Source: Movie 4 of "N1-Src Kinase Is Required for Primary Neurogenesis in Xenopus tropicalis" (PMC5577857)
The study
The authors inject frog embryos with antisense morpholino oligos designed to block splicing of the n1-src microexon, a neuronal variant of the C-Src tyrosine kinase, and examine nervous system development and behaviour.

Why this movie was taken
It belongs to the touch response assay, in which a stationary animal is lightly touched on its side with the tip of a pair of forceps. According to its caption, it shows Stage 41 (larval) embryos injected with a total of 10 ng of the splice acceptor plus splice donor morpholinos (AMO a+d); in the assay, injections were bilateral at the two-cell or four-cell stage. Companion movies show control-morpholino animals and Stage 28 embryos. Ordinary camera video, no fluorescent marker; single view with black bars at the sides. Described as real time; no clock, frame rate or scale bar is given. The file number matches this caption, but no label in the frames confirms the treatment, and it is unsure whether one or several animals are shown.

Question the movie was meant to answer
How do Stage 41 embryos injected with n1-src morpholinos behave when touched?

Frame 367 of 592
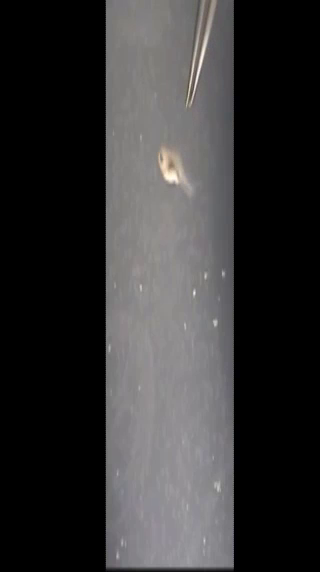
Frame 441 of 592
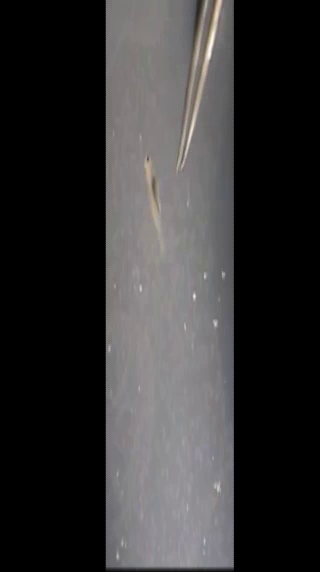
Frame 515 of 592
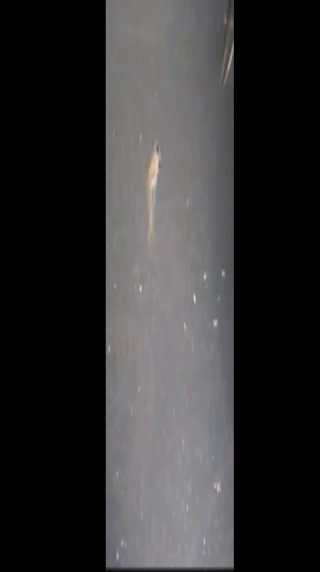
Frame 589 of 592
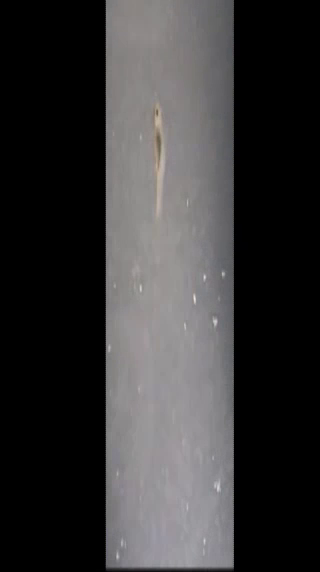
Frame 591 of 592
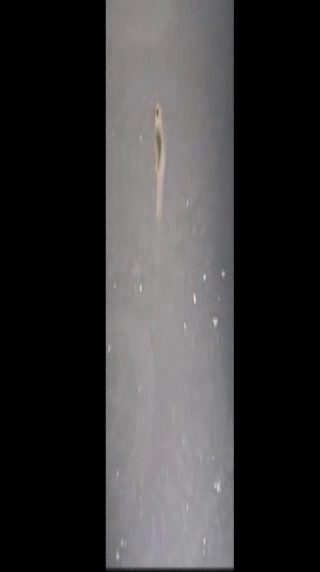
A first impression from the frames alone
A light touch evokes slow, very large side-to-side folding that outlasts contact and yields little travel. Seen: after the tip rests on the flank, the body folds into tight C or ring shapes on both sides (for example 557 and 574). It continues for about 80 frames with the tool clear of the body, and the head ends only about a third of a body length ahead. Notes place folds away from the touched side 8-17 frames apart, about 2-4 per second if the file runs at 30 frames per second. Known: normal tadpole swimming runs at 10-25 cycles per second [PMC5669369], and slow strong bending (struggling) is normally tied to sustained gripping. Inference: the touch may recruit a struggling-like or immature coiling-like programme rather than swimming. The failure would then lie in choosing or patterning the motor programme, not in sensing or strength.

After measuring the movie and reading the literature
Touched tadpole folds side to side, barely moves
In one of about six touches in a movie captioned as frog larvae lacking a neuronal form of Src, the larva answered with twelve slow, large folds, mostly alternating left and right, and ended only about a third of a body length away, whereas both control escapes at the same stage carried the animal out of or across the view.

Limits first. This is one fold train, in 1 of 3 clips and 1 of about 6 touches, without a treatment label in frame. It was found in none of the three other movies, including the Stage 28 knockdown movie. Nerve or brain recordings, high-speed video, more animals and rescue would be needed to name the motor programme or its cause, and cannot be run here.

A healthy larva touched on the flank bends away and swims off. In the third clip the larva instead folds away from the tool, then to the other side, and continues from about frame 499 to 578, although the tool has left by 505.

Two features of the file had to be settled. Every sixth frame repeats, as in 25-per-second video padded to 30. The picture is squeezed sideways about threefold, judged from dust shape and body length at different headings. After correction there are 12 folds of 103-197 degrees; 7 are about a half circle and 5 are smaller. Ten of 11 successive pairs change side. Left folds recur every 8-16 frames, about 2-4 per second, and slow with time. Late folds open and close smoothly over several independent frames, so they are not misread fast strokes; an early stretch is less secure. Net travel is 0.34 body length. In the Stage 41 control, 2 of 2 escapes carry the animal away, one by 2.5 body lengths in 13 frames with a nearly straight body. A Stage 28 control does make one large bend at the start, so a single bend is ordinary; the repetition with little travel is not.

The meaning is open. Struggling is slow, strong bending, but is described as lasting only during prolonged stimulation and then becoming swimming (PMC5669369). Here neither holds, pauses intervene, the last two folds are on one side, and the animal had folded twice earlier without contact. The C-shaped contractions scored as seizures in NeuroD2-edited tadpoles (PMC11228833) fit about as well, as may immature coiling. By inference, muscle power and some left-right alternation remain in this animal, which qualifies the word 'uncoordinated'.

The paper already reports the phenotype in general terms: 'twitch or spasm', with about 90% of AMO embryos non-responding against about 5% of controls (Fig. 4E). In the passages read it scores only swim-away or not. What remains new is a finer description of one episode, of a known kind and modest interest. Fast video with paired motor-nerve and brain recordings in several labelled, rescued and control siblings would decide.

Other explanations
1. Fast strokes aliased by the camera. Against: smooth rise and fall at 551-558 and a held fold at 545-548. Open for 513-526. About 0.05 for the whole effect.
2. Sideways squeeze creates the fold or hides travel. The squeeze is real, but corrected bends stay above 100 degrees and travel is 0.34 body length. About 0.03.
3. Tool or dish holding the animal. Tool clear from 505; body and head move freely in view. Sticking to the dish cannot be excluded from one view. About 0.08.
4. Seizure-like C-shaped contractions. For: scored in Xenopus when head and tail pass half a circle (PMC11228833); pauses; two folds without contact. Against: only 4 of 12 folds measure 180 degrees or more, the train starts at a touch and mostly changes sides. About 0.3.
5. Mechanical cause: bent or kinked tails in Fig. 4C. Against: this animal lies fairly straight at rest. Could contribute; about 0.1.
6. Individual variation, or off-target or general morpholino toxicity. Not excluded: one train, absent from the other clips and from Movie 2, and no behavioural rescue seen in the passages read.
7. Ordinary start bend. A control also shows one large bend at onset (Movie 1 frame 68). It can explain the first fold but not twelve with little travel. About 0.05.

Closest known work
NEAREST: PMC5577857 (source; passages and Fig. 4 opened): same animals; already reports twitch or spasm and failure to swim away. What is left as new is only the description of one episode: fold size, mostly alternating sides, 2-4 per second, persistence after contact.
PMC11228833 (opened, passages): NeuroD2-edited X. laevis tadpoles with C-shaped contractions called seizures. Same posture; differs in being spontaneous, another gene, with calcium imaging.
PMC5669369 (opened, passages): swimming 10-25 Hz; struggling slower and stronger, only during prolonged stimulation. Same slow strong bending; differs in stimulus and in ending with swimming.
PMC5494356 (opened, passages): struggling evoked by 40 pulses at 30 Hz; electrophysiology, no knockdown.
PMC4657333 (opened, passages): slit2 or robo2 morpholinos disorganise swimming; trajectories, not fold shape, in the parts read.
PMC12369926 (opened, passages): later N1-SRC paper; restates abnormal touch responses only, in the parts read.
PMC12626424: search result only, not opened; zebrafish microexon deletions.

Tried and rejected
Spliced frames: cuts at 127 and 292, none in the window. Aliasing: rejected for late folds, open for early ones. Sideways squeeze: found and corrected; by inference the 'foreshortened' body at 336-390 is mostly an oblique heading.

Went against the reading: the train is missing from clips 1 and 2 and from knockdown Movie 2; 5 of 12 folds are well short of a half circle; the last pair does not alternate, nor does the weak 513-518 stretch; folds occur without contact at 359-371; a Stage 28 control makes one large bend; speck elongation gives a smaller squeeze than 3.35.

Not usable: skeletons on low-contrast straight poses or closed rings; clip 1 tracking, dominated by the tool. Not done: bend angles in control movies, frame-by-frame reading of all of Movies 1 and 2, blind scoring.

